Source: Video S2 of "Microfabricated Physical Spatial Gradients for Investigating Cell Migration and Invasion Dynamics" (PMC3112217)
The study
The authors build PDMS microchannels bonded to glass, each with a tapered junction joining a larger channel (15 µm wide, 10 µm high) to a smaller one (4 µm wide, 10 µm high), and film how different cell types migrate when the space around them narrows. The device design has six taper angles (1, 2, 3, 7, 15 and 40 degrees), so some junctions narrow gradually and others abruptly.

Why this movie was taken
It is a sample multichannel experiment with MDA-MB-231 cells, a human line derived from metastatic breast carcinoma and used as the highly metastatic model. Cells are unlabelled and untreated, seen by transmitted light with a 10× objective at 37°C. Many parallel channels run horizontally in one field; cells were loaded from the larger-channel side. The methods give 2.88 min per frame, and playback is 10,000 times real time (1 s of video is 2.78 h). No clock or scale bar is visible.

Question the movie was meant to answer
How do these cells move along the channels, and what do they do at the tapered junctions?

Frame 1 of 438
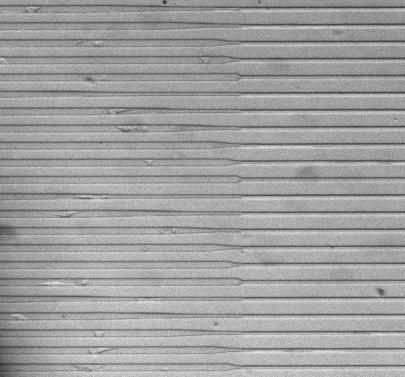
MDA-MB-231 cells, a mesenchymal-like metastatic breast carcinoma line, have entered the larger channels and are adhering there, mostly alone or in small groups, so each can move with little contact from neighbours. In other work, such cells advance by polymerising actin at the front, gripping the walls through integrins and pulling up the rear with myosin II. Channel walls confine that cycle to one axis, so a cell can essentially only advance, stall or reverse.

The junction then tests deformability. The cytoplasm can squeeze into a 4 µm slot, but the nucleus, usually wider than that, must deform, probably making it the main obstacle. Gradual tapers would impose this strain over a long distance, abrupt ones almost at once.

Most of the population is still upstream, but some cells have probably already squeezed in. Several narrow segments contain a brighter stretch that seems to fill the slot, the clearest about 110 µm long just past a fairly steep taper. Upstream, some cells are stretched thin along the channel, as expected of spread, polarised cells, while others are compact or wedge-shaped against a wall. One cell already sits just short of a fairly abrupt junction. A single frame cannot show direction or speed, and nuclei are not resolved.

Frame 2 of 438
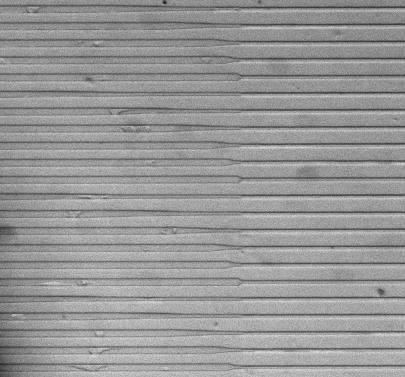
The cells are mostly remodelling their shape in place, with little net migration, which fits a nominal interval of about 3 minutes. The clearest change is in a wedge-shaped cell in a gently tapering channel. Its rear has drawn in and its outline has shifted several micrometres toward the junction, probably because myosin II contraction pulled up the tail while actin pushed the front outward. One step cannot separate this from a brief shape fluctuation.

The clustered cells have changed outline slightly, and a few compact cells have become fainter. They may be flattening as adhesions spread, but a small focus change could cause the same fading.

The cell waiting before the fairly abrupt junction has not entered it, and the filled stretches in the narrow segments have not moved measurably, so nothing yet shows how the nucleus copes with squeezing. Neighbours behave differently despite sharing similar channels, which suggests that each cell runs its own protrusion and contraction cycle.

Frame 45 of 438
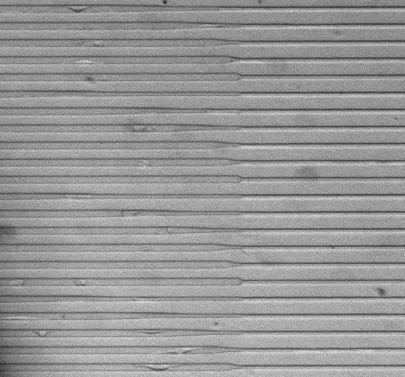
The migrating cells upstream now show persistent, directed movement, covering roughly 100-200 µm toward the junction in about 2 h, while several compact cells stay put. The movers repeatedly switch between stretched and wedge-shaped forms, consistent with a front extending along a wall and the rear catching up. New cells follow from the loading side. The forward bias is not universal: a cell that lay inside the slot of a gently tapering channel backs out by about 120 µm, and another slot cell slides back roughly 40-50 µm to its throat.

Confinement is now being tested. The wedge cell noted earlier starts slowly, then advances about 120 µm to the beginning of its gentle taper. In a similar taper, a long cell runs about 200 µm and thins as its front reaches the slot. The cell waiting at the steeper junction reaches the throat within about an hour and lodges there, its front some 50 µm into the slot and its rear still at the entrance. That arrest could reflect a nucleus resisting deformation, but nuclei are unresolved.

One long-static, elongated cell recoils by about 75 µm within 17 min toward the loading side and becomes compact, probably after adhesions at its forward end let go.

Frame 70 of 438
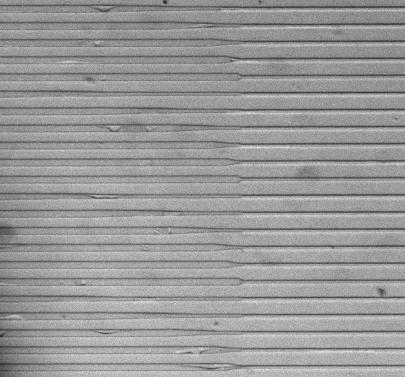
The cells run their migration cycles independently, and several are now going backward: two cells in one channel both retreat toward the loading side by roughly 75-85 µm in about 72 min, and a neighbour a few channels away leaves the field that way. Confinement fixes the axis, but each cell's front-rear polarity probably sets its direction.

Junctions seem to slow even fast cells. One cell covers about 100 µm, its tail drawing in abruptly, probably by myosin contraction, then stretches to the throat. Its neighbour enters the taper, elongates, then slides partly back, as if probing without committing. In a gentle taper, the long cell that had reached the slot inches its front about 40 µm inside while its rear stays in the taper, so entry is slow. The cell that had backed out of another slot pauses just upstream. Nuclear resistance is one explanation; lost polarity or adhesion is another.

One group abruptly becomes two bodies because a cell recoils by about 45 µm from a static compact one. In a very gentle taper, a cell draws into a blunt, compact block and then lengthens with two thicker regions. A division is possible: MDA-MB-231 cells can remain elongated through mitosis in confinement-forming matrices [PMC4872764].

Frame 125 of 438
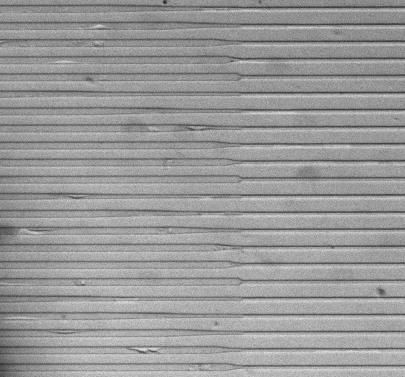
One cell has now taken its whole body through a gentle taper into the narrow segment, so these cells, nucleus included, can deform enough to enter the 4 µm slot. Its front entered over an hour before, its rear cleared the throat about 2.7 h after that, and it now fills some 90 µm of slot just beyond. Farther along another slot, cells already inside move onward by over 100 µm.

Other cells abandon junctions. Over about 2.6 h, the thin cell that had backed out of a slot retreats another 200 µm or so and fattens into a wedge, probably with flipped front-rear polarity. A cell at a steep throat pushes a process about 60 µm into the slot, holds, then loses it within about 10 min and withdraws. Since retreats continue far beyond the taper, nuclear resistance alone cannot explain them.

A newcomer covers over 400 µm in about 2 h as a compact wedge. It meets a long-static compact body, which then travels just ahead of it, perhaps pushed along, to the throat.

Elsewhere, a cell that had withdrawn from its junction draws in, stays short and blunt for about an hour, then becomes two bodies of similar size. No other cell reached it, so division is likely; MDA-MB-231 mitosis need not be fully rounded [PMC4872764].

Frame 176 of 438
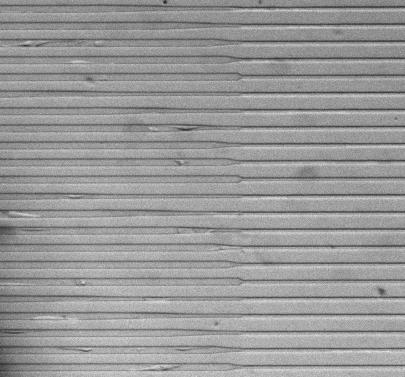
Individual cells set and reset their own polarity. One reverses in the wider part of its channel: over about 2.4 h it backs up by roughly 60 µm, pauses, then returns almost to its start. No throat blocked it, so the turn probably reflects its actin-rich front and contractile rear swapping ends.

A second cell passes fully into a slot. In a very gentle taper, a cell that had separated from its partner runs to the throat, and its rear follows its front inside within about 45 min. It then crawls at under 1 µm/min, so the slot slows it. The earlier passing cell moves on until its front is about 220 µm beyond the throat. By contrast, another extends about 70 µm into a steeper slot, then begins to withdraw while its body remains at the entrance. In a gentle taper, the front material of a touching pair goes into the slot.

The two bodies from the likely division part, one retreating and the other heading for its junction, ending about 200 µm apart. Elsewhere, a wedge-shaped cell advances at roughly 2 µm/min until it reaches a long-static compact body; then both move together into a gentle taper.

Other cells retreat, one leaving the field with increasing speed, while newcomers enter.

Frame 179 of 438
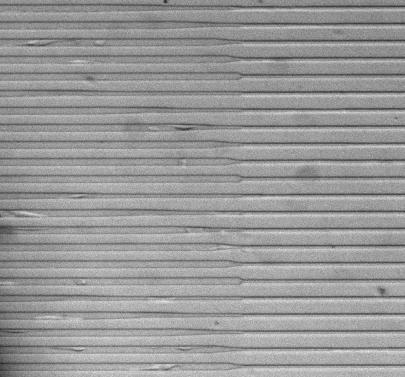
The pair in the gentle taper, formed when a moving cell reached a static compact body, keeps working its way into the narrowing. Over about 9 minutes the leading material gains roughly 20-25 µm and the rear follows by somewhat less, and a gap begins to open between them. The compact body in front is therefore probably being driven ahead, while the mover behind starts to lag as the taper tightens. The taper is not stopping this material yet, although its front still appears short of the narrow segment.

Elsewhere polarity stays independent: a wedge-shaped cell backs off by about 15 µm, while several cells in other channels advance roughly 10 µm or less. The stretched cell at a steeper throat hardly moves. A compact cell appears fainter, but a slight focus change could explain that. The cells already inside narrow segments keep their positions to within a few micrometres, as expected for such a short interval at their slow pace.

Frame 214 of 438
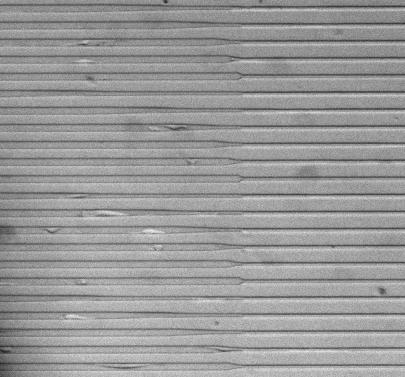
The cells at the tapers extend, let go and try again. The stretched cell at a steeper throat withdraws about 60 µm within the first 17 min and becomes compact. It holds for about an hour, then pulls back another 70 µm or so, again within about 17 min. Slow extension and fast shortening suggest that its forward adhesions fail, or its actin front collapses, letting cortical myosin tension recoil the cell.

In a gentler taper, the touching pair separates. The compact body runs on and wedges itself just inside the slot, while the mover behind retreats by about 90 µm. A body that had never moved by itself was probably pushed there.

Inside the slots, polarity also differs. The cell from the very gentle taper resumes at about 1 µm/min, its rear now some 140 µm past the throat. The first cell to pass has turned round and heads back by about 50 µm, so a slot does not fix direction.

Upstream, a cell backs up to the field edge while its neighbour advances about 55 µm and stretches thin at the throat. A long spindle cell advances about 170 µm at a steady 1.6-1.8 µm/min with trailing material, probably a second cell or tail.

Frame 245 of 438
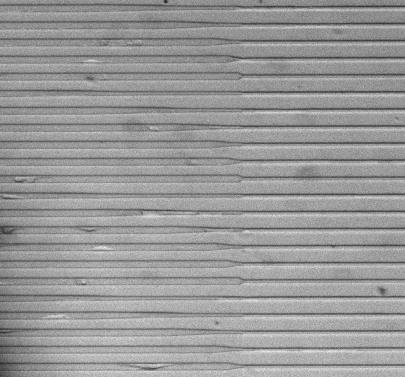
A cell has now slid bodily through a steeper throat: it stretches, its front enters the slot, and its rear clears the entrance about 80 min later. Its front lies close to a cell already resident in that slot, so the way ahead may be occupied. In the very gentle taper's slot, the cell that passed earlier keeps advancing at about 1 µm/min, and the first passer continues back toward its throat.

The cells upstream move in fits and starts, probably because protrusion lengthens a cell before adhesions at one end let go and cortical myosin pulls the body up. The last channel's spindle cell stretches with little progress for over 40 min, then shortens and jumps roughly 70-80 µm forward within about 17 min. Another elongated cell recoils backward and becomes compact; a third extends, holds, then slips backward, so release can occur at either end.

One wedge cell retreats about 70 µm, then reverses within a wide, untapered stretch and advances nearly 150 µm. No narrowing turned it.

In gentle tapers, a long cell with trailing material advances about 130 µm while elongating, and two others thin as their fronts reach the slot, with most of each body still in the taper.

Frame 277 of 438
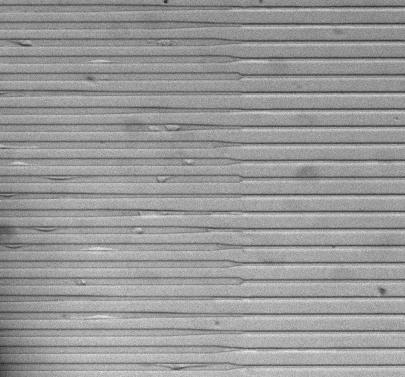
A passage is completed: the cell from the very gentle taper travels the whole visible slot and leaves the field, over 330 µm beyond its throat. Its last 200 µm or so ran at about 1 µm/min, so these cells can keep a stable polarity while fully squeezed.

Full entry is not commitment, however. The cell that had just slid through a steeper throat turns round soon after its front comes up against the resident cell and is now backing through the throat. Contact inhibition could explain the turn, but so could independent polarity. The first passer has also returned to its throat. Another cell, which had only put its front into a gentle slot, backs out and becomes compact.

Upstream, two touching pairs part. In one, both cells advance, but the leader keeps going as a compact wedge for nearly 300 µm in about 92 min (roughly 3 µm/min), while its partner stretches and stalls. In the other, one cell retreats about 180 µm while its neighbour advances, then slips back slightly.

The last channel's spindle cell shortens and jumps forward, then stretches again with little progress. Another advancing cell leaves a small static remnant, perhaps torn rear membrane, and newcomers enter.

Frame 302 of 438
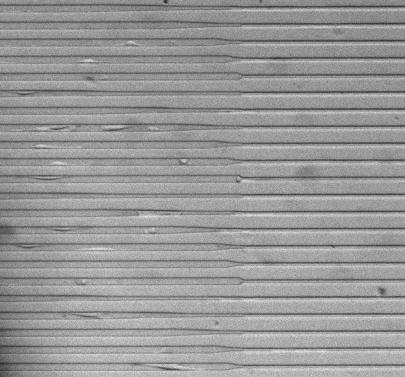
The strongest forward run now carries a cell into an abrupt junction. A compact cell covers about 170 µm at near 3 µm/min and reaches the throat. Its rounded body lingers at the entrance for perhaps 20 min, but its front does not stop and already lies some 60-70 µm inside the slot. Protrusion therefore leads through the step, and the sudden narrowing, probably resisting the unresolved nucleus, holds back only the rear.

Other cells undo their progress. In the last channel, the spindle cell advances about 40 µm, then shortens and slides back. The cell that had passed fully through a steeper throat emerges and retreats over 100 µm upstream. The first passer brings most of its body back into its gentle taper. Two cells in other gentle tapers keep only their fronts in the slot, one for over three hours, so the slow step is bringing the body through.

Elsewhere, the touching pair overlaps, then one cell leaves toward the loading side while another remains near the original static position. Either they passed each other or the static cell left and was replaced. Newcomers advance toward them.

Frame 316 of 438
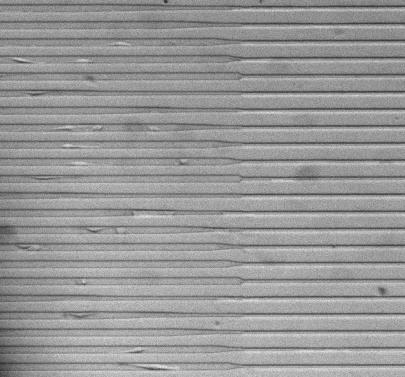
The cell at the abrupt step has squeezed through. Its rear clears the throat within about 15 min of the start of this interval, leaving the wide side empty without retreat, and by the end a filled stretch roughly 90 µm long lies inside the slot, its front around 150 µm past the step. Front entry to rear clearance took only about 45 min. The nucleus presumably deformed while actin protrusion and cortical contraction drove the cell through; the squeezing itself is unresolved. An abrupt step is thus no harder a barrier here than the gentler tapers in which other cells still hold their bodies outside. The first passer, which had backed to its throat, now pushes forward into its slot again.

Elsewhere, reversal persists. One stretched cell recoils about 60 µm within 6 min, consistent with adhesion release, then backs up until it touches a neighbour. Another retreats and compacts beside a touching pair, while two cells in one channel converge in short jumps. The last channel's spindle cell slips back about 40 µm.

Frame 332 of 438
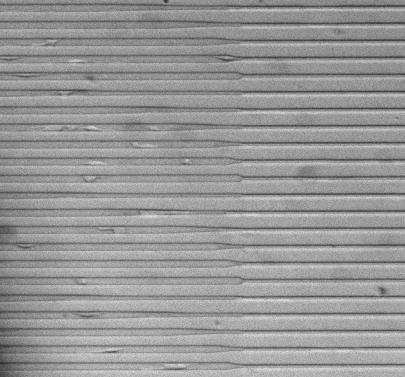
A throat entry again proves reversible at a steeper junction. The cell that had lodged there for some 14 h, mostly inside the slot, withdraws within about 15-25 min and then holds as a wedge just short of the constriction. No cell approached it from the loading side, so loss of grip at its front is a likely cause. By contrast, the cell that squeezed through the abrupt step keeps going, its rear now over 130 µm inside. In a very gentle taper, a cell that had kept only its front in the slot for hours is finally drawing its body in, so a long wait can end in entry.

Behind the abrupt-step cell, a stretched cell shortens into a wedge and advances roughly 80-110 µm, consistent with rear release. In another channel, a cell covers about 130 µm forward in 46 min; its thin front extends while the body pauses, then the body catches up. The last channel's spindle cell likewise compacts and jumps forward within about 9 min.

Polarity remains individual: one cell runs roughly 130 µm backward, fastest at first, while a newcomer enters two channels away.

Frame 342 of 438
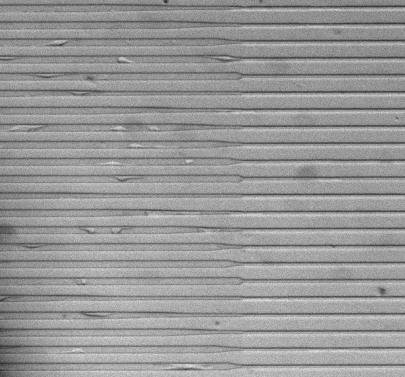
A second cell in the very gentle taper class completes its entry: its rear clears the throat after nearly 5 h of partial insertion, and it then lies about 95-100 µm long just inside the slot. The cell beyond the abrupt step reaches roughly 230 µm past it, then reverses by about 25-30 µm, so polarity can flip even when fully squeezed. The first passer goes the other way and draws almost all its body back into its gentle taper.

Upstream, cells are mostly moving forward, and several show release of one end followed by a run. A stretched cell compacts and jumps about 40 µm in 6 min, then keeps advancing to a total near 110 µm (almost 4 µm/min). Detachment of its rear probably let myosin tension pull the body up behind an already extended front. In the channel with the abrupt step, the follower grows a thin leading process and gains about 75 µm. A cell lower down recoils the opposite way, losing half of its 75 µm early.

Contact again ends in separation: touching cells part, one retreating and one advancing, which fits contact inhibition without proving it. One broad outline elsewhere splits late into two cells that had earlier run into each other. The wedge at the steeper throat lengthens but does not enter.

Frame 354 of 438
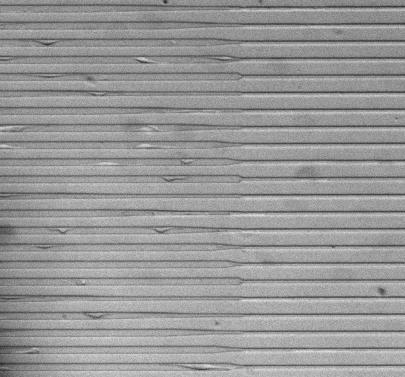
The cells again show that touching can end in different ways. In a gently tapering channel, a trailing cell jumps about 40 µm within 6 min, probably as its rear adhesions let go, and stops against its neighbour. The two then creep forward together by 15-20 µm as one outline, with no retreat so far. Elsewhere, a close pair widens its gap from about 60 to 220 µm, one cell backing up while the other advances. Contact inhibition is therefore not obligatory here, though separation could still follow.

In an abrupt-step channel, the wedge cell advances about 110 µm (roughly 3 µm/min) by repeatedly extending a thin front and then compacting, its fastest step about 40 µm in 6 min. The last channel's spindle cell shortens, then stretches a process to the throat. Another cell retreats steadily by about 100 µm.

The first cell to have passed a gentle taper is now entirely back on the wide side, almost 12 h after its rear first cleared the throat. The cell beyond the abrupt step backs up another 25 µm or so but stays well inside, and the recent entrant from the very gentle taper keeps its place. The wedge at the steeper throat still stalls.

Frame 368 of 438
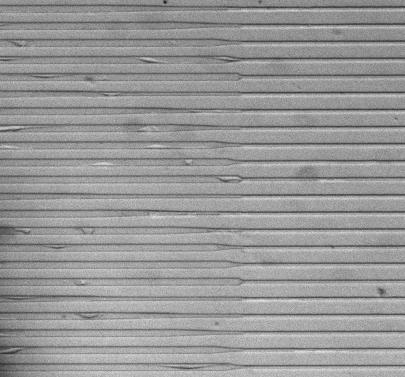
A second cell now commits to the abrupt step in the channel where one passed earlier. The wedge advances another 110-125 µm in about 40 min (roughly 3 µm/min), with a thin process leading its body, and ends stretched against the throat. Its body is still on the wide side, so the nucleus has probably not yet been tested. Its predecessor remains in the slot ahead and has resumed its forward course, its rear some 150 µm past the step, so its earlier reversal was temporary.

Polarity remains unstable elsewhere. The advancing member of the recently separated pair waits about 6 min, then reverses for roughly 165 µm, following its still-retreating partner and narrowing their gap. Separation therefore did not fix its direction, which weakens contact inhibition as the whole explanation.

One stretched cell holds for about 26 min, then shortens and jumps backward some 50 µm within 9 min, consistent with adhesion release and myosin-driven recoil. Another compacts within 6 min, then re-elongates. The steeper-throat wedge stays stalled.

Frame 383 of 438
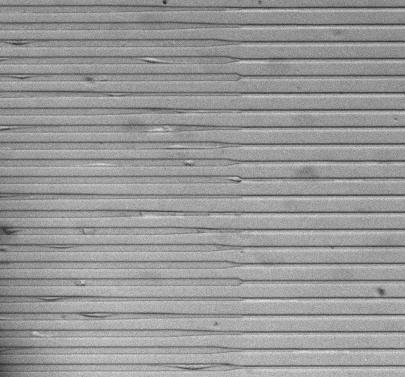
The cells show that reaching a junction and getting through it are separate steps. At the abrupt step, the wedge draws in its rear by about 25 µm and compacts against the throat. Its front has slipped perhaps 45-50 µm into the slot, but its bulk stays on the wide side for all 43 min, already matching its predecessor's whole transit. The nucleus may be resisting here. The predecessor moves on ahead at under 1 µm/min.

The wedge long stalled at the steeper throat slips back into the slot within about 6-10 min, returning to the place it had occupied for hours before it emerged. Withdrawal there was thus only a temporary slip.

Release can drive either direction. One stretched cell holds for nearly 30 min, then recoils about 55 µm backward within 9 min. Another jumps roughly 65 µm forward in about 6 min, then creeps and re-elongates. A third appears to gain about 45 µm, then springs back as quickly, suggesting failed front adhesions.

Elsewhere, material in a gentle taper lengthens toward the narrow segment, and a newcomer enters.

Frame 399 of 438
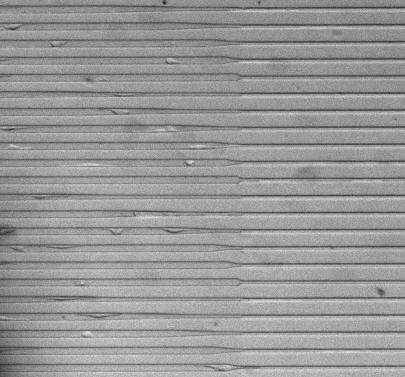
A second cell has squeezed through the abrupt step. Its rounded body shrinks from the throat over the first 25-30 min and leaves the wide side empty, with no retreat. Two filled stretches now lie in the slot: this cell with its rear just inside, and its predecessor roughly 100 µm farther along. Front entry to rear clearance took about 75-80 min against 45 min for the first, so the long pause was a delay, probably while the nucleus deformed, not a final arrest.

In the last channel, the spindle cell also commits: its body advances about 65 µm into the taper and its thin front extends some 45 µm into the slot. By contrast, the first passer, now long back on the wide side, retreats about 150 µm up its channel. In another gentle taper, a cell that had swung forward and back at the throat about once an hour for over six hours finally leaves it and heads upstream.

Stored tension still seems to drive bursts. One stretched cell holds for about 30 min, then compacts and runs about 95 µm within 14 min; another jumps 40 µm late. Two cells sharing a channel converge, halving their gap.

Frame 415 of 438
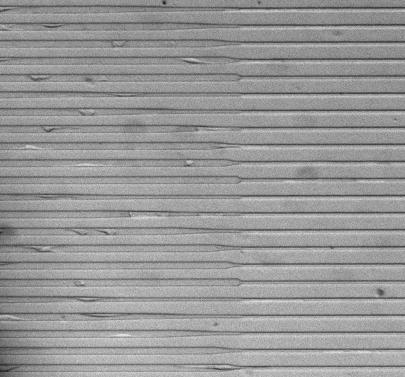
The cells still set direction individually, but one retreating cell seems to influence its neighbour. In a gently tapering channel, the leading cell holds for about 14 min, recoils roughly 60 µm within 9 min, then backs up more slowly. As it comes within about 50 µm, the stationary cell behind it starts retreating too, and both move off with that gap roughly kept. Thin processes may touch and trigger repolarisation, though coincidence is possible.

In another channel, a trailing cell catches a stretched one and they become a single outline.

Forward motility continues elsewhere: one wedge covers about 135 µm steadily (near 3 µm/min), while another advances about 75 µm, quickly at first, then slows and stretches, as if release of its rear spent stored tension.

Beyond the abrupt step, the second passer advances until its rear is about 90 µm inside and closes on its predecessor, which has nearly stopped. At other junctions, one stretched cell slides about 50 µm into a steeper throat, its front now inside the slot, and another thins into a gentle taper; neither has its body through. The last channel's spindle cell stays lodged, probably with its nucleus still on the wide side.

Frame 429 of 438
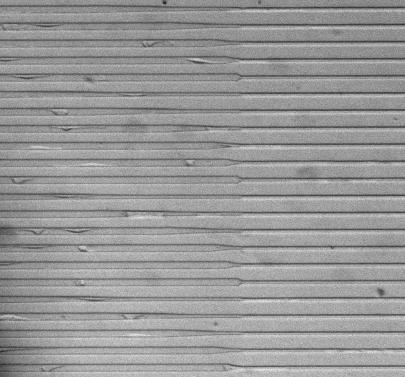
The last channel's spindle cell finally releases its rear. After holding for about 6 min, its roughly 70 µm wide-side outline collapses within about 9 min to a small body against the throat, where it stays. At the same time its front lengthens to about 90 µm inside the slot. Myosin-driven recoil toward a front anchored in the constriction would explain this. Part of the cell is therefore inside, but its bulk, probably with the nucleus, has not passed. A follower advances about 90 µm behind it. Both cells beyond the abrupt step have nearly stopped.

Another spindle cell shows the same release in open channel: it compacts and jumps about 65 µm forward within 9 min, then slows sharply.

Contact is again temporary. A merged outline separates into two cells; one stays while its partner runs about 90 µm forward and rounds up. The retreating pair noted earlier keeps backing up, but its gap widens from about 60 to 85 µm, so the two are not mechanically coupled.

Polarity stays individual: one wedge backs steadily by 60 µm, a neighbour gains 40 µm, and a newcomer enters an abrupt-step channel.

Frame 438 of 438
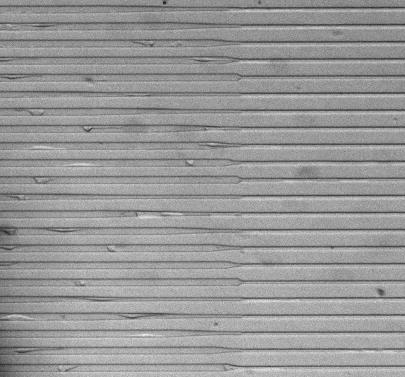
The cells end as they began, each running its own reversible migration cycle. At a steeper throat, the body that had slid in re-emerges by about 40 µm, yet a filled stretch of some 80 µm stays in the slot ahead. Either one cell is now stretched across the entrance or a leading cell has gone in and its follower has backed off.

Polarity can also flip without a junction. One cell advances about 40 µm in 9 min, then slips back to its start, leaving material ahead that may be a retraction remnant or a second cell. Another holds for about 9 min, compacts, then recoils roughly 75 µm backward within 6 min, consistent with adhesion release and myosin-driven shortening.

The parted pair now diverges, one cell advancing about 70 µm while the other retreats. The retreating pair's gap widens again. In the last channel, the throat cell stays lodged, its front still in the slot, as its follower gains about 40 µm.

Over roughly 21 h, at least six cells brought their whole bodies into a narrow segment, through gentle, steep and abrupt junctions alike. One left through the far side, two came back, and three remain inside. Retreat and stalling were still common, and nuclear resistance remains inferred.

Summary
MDA-MB-231 cells entered the larger channels and moved along one axis, each apparently setting its own polarity. They advanced within 2 h, and by 3 h several were retreating. Forward runs reached 2-4 µm/min in wide channel; reversals continued throughout, including in wide stretches far from any throat. Many cells alternated slow elongation with abrupt shortening. Probably actin extended the front until adhesions at one end failed and myosin-driven tension recoiled the body. Touching cells sometimes parted, sometimes crept together. One cell probably divided in its channel at about 5 h, and another possibly earlier.

Some slots already held cells at the start. During the movie, at least six more brought their whole bodies inside. In gentle tapers, one crossed at 2.2-4.9 h, turned round about 220 µm inside and was back on the wide side by 16.5 h; another crossed at 6.1-6.9 h and left the field through the slot near 13 h; a third needed from 11.2 to about 16 h. A steep-taper cell was inside by 11.5 h and out again by 13.7 h. Two crossed one abrupt step, at 14.0-14.7 h and 17.5-18.8 h, and stayed inside. Others inserted only a front, sometimes for hours. Nuclear deformation plausibly limits entry, but nuclei were never resolved.

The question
The movie answers this largely. It shows intermittent, reversible, largely individual migration in both directions (frames 45, 70, 176, 214, 245). At tapers, cells elongate, send a front into the slot, and then wait, retreat or pull the body through (frames 125, 176, 245, 302-316, 342, 366-399). Cells inside usually moved at about 1-2 µm/min or less and could still reverse (frames 214, 277, 342). Entry therefore neither requires a gradual taper nor commits the cell. This agrees with other work in which MDA-MB-231 cells permeate 3 µm channels [PMC11806051]. The movie cannot rank taper angles, since few cells reached each junction, nor separate nuclear resistance from weak adhesion or lost polarity.

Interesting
First, the time from front entry to rear clearance varied more within a taper class than between classes: about 45 and 75-80 min at the abrupt step, but about 45 min and nearly 5 h at the gentlest taper. Cell state, such as nuclear size or stiffness, may matter more than geometry. The times are fairly secure; the cause is a guess and numbers are small. Track labelled nuclei in many channels and compare lamin A levels.

Second, one cell swung back and forth at a gentle throat seven times, every 60-72 min for over six hours, before leaving. Polarity may reset each time the front meets the slot. In other work, MDA-MB-231 cells hop persistently between two wide areas joined by a narrow bridge [PMC12392504]. The rhythm is secure for this one cell. Image Rac or actin reporters and inhibit ROCK to see whether the period changes.

Third, long-static compact bodies were displaced when migrating cells reached them, and one travelled about 160 µm to lodge just inside a slot, while another in an abrupt-step channel stayed put for 21 h. They could be dead or weakly adherent cells that movers push. The displacement is clear; their state is unknown. Test with viability dyes and adhesion markers.

